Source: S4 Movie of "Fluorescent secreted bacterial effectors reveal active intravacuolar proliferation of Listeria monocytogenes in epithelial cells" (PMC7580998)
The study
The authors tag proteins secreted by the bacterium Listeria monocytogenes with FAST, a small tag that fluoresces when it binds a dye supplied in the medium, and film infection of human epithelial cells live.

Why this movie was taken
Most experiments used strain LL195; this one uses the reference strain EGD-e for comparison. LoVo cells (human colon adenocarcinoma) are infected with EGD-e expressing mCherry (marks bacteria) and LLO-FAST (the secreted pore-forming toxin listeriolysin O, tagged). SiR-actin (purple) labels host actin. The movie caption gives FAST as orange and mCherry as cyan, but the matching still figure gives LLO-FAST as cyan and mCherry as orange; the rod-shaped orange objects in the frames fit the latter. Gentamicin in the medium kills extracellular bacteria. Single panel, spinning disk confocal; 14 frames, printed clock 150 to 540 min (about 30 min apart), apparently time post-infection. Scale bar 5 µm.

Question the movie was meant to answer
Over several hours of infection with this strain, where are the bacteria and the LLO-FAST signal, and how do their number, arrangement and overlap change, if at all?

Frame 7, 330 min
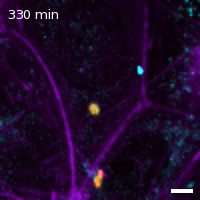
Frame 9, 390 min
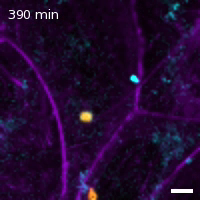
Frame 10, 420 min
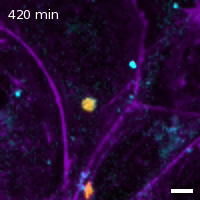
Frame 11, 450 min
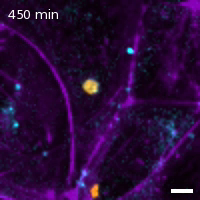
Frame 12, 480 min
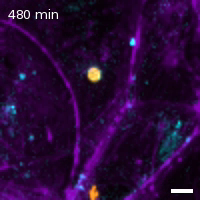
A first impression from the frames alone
Listeria appears to multiply for hours in one tight, LLO-rich compartment that then opens all at once. Seen: the rounded body is matched in mCherry and LLO-FAST, grows from about 2 to 3.2-3.4 µm, stays single through 480 min, and is replaced by about a dozen separate rods at 510 min. One or two founders could not make that many in 30 min, so the rods were already packed inside. Known: LLO normally opens the entry vacuole early, and vacuolar replication in epithelial cells has been reported. Inference: here a toxin-loaded vacuole acts as a long-lived growth niche in the reference strain. The paradox is that a pore-forming toxin accumulates for hours without opening the compartment. Similar spheres occur in LL195 in the companion movie, so the value is mainly that EGD-e can do the same, shown at one site.

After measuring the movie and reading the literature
Listeria multiply inside a vacuole, then burst out
In this movie one of two groups of Listeria grows for hours inside a compact, toxin-marked pocket of a human cell and is then found scattered as about 14 separate bacteria, which is the result the paper itself reports.

What this movie cannot test comes first: it has no membrane marker and no probe for the cytosol, and shows one EGD-e site. Vacuole and rupture are inferred here; they rest on other experiments in the paper.

Listeria usually leaves its entry vacuole within minutes by means of listeriolysin O (LLO). The first reader saw instead one compact body, positive for bacteria and LLO, that grew for hours and then became many rods. This is real, for 1 of the 2 bacterial groups in the field; the lower cluster neither grows nor opens. The body is present from 150 min at 1.8-2.0 µm and reaches 3.0-3.1 µm by 450-480 min. Its bacterial signal rises fourfold, mostly after 270 min, then doubling about every 112 min. At 510 min it is gone and 14 bacterial peaks surround its place. Scaled to those rods, the body held about 3 bacteria at 150 min and 12 at 480 min, so most were packed inside before it opened. The area-based whole-movie doubling time is slower, 205 min.

LLO signal relative to mCherry exceeds that of the lower cluster, clearly from 240 min but weakly before, and falls to its level when the rods disperse. The toxin grows in proportion to the bacteria rather than becoming more concentrated, so 'LLO-rich' needs qualification. Actin-positive bodies beside the rods suggest cytosolic access. 'All at once' means within 30 min.

All 4 spheres followed in 2 companion movies open the same way, though the authors chose those movies. In S5 the cytosolic wall probe is at floor on both spheres before the first opens; the published quantification shows labelling after rupture. Replication in a long-lived entry vacuole, then rupture, is the best reading (about 0.93).

It is exactly what the paper reports. The text cites this movie for EGD-e growth in LLO-decorated vacuoles and S6A Fig shows this very cell. It gives a 102-min doubling time, states that vacuoles stay intact despite LLO, and finds lifetime uncorrelated with LLO level. S9 repeats the sequence in wild type and two mutants, while bacteria lacking LLO barely grow; Fig 6 draws the model. Macrophage vacuoles and late hepatocyte vacuoles are separate known cases. The S6A panel labelled 9:00 is the frame clocked 510 min. Nothing of substance is new, so the score is low.

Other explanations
(a) Cytosolic microcolony that disperses, about 0.04. For: no membrane marker here. Against: LLO-FAST excess lost at dispersal; probe exclusion in S5. (b) Rods from another plane or cell, about 0.02. For: 30-min interval, flattened view. Against: rods surround the sphere's last position, sphere gone in the same frame, similar total mCherry; same event at shorter intervals in S3 and S5. (c) Secondary or autophagic vacuole rather than entry vacuole (vacuolar growth still true), about 0.05, overlapping the main reading; not excludable at this site; the first frame is already 150 min. Late LisCVs are slow or non-replicative. (d) Focus or brightening only, under 0.02: the lower cluster in the same frames does not brighten, though it is partly clipped. (e) LLO-FAST as bleed-through: unlikely from 240 min on; not cleanly excluded before.

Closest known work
Nearest: PMC7580998 (opened), same movie, cell and claim; nothing of substance is left as new. PMC8746789 (opened, passages): rapid replication in spacious entry-derived vacuoles of macrophages under PrfA inhibition; summarises SLAPs (about 8 h generation time) and eSLAPs (102 min); differs in host cell and drug. PMC5708623 (opened, passages): LisCVs in hepatocytes and trophoblast cells, formed late after the actin-based stage, slow or non-replicative. PMC9973280 (abstract only): rapid escape from Rab7-positive vacuoles in HeLa cells. The original SLAP paper (Birmingham et al., Nature 2008) was not found by search and is known only as cited.

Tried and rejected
My assumed orange colour vector is approximate and the automatic 'pure orange' estimate in a check was contaminated by clock text or scale bar; the raw green/red ratio was used for LLO-FAST instead. The hole in the actin channel at the body follows from unmixing a clipped colour and was not used. The round-body detector also picks up purple structures late in the main movie and crowded bacteria in S3. The earlier idea of 2 founders and nearly three doublings was dropped: signal rises only 4.0x. Automatic S5 rod-labelling average: contaminated by nucleus, not used. Rising toxin concentration as trigger: no clear trend.

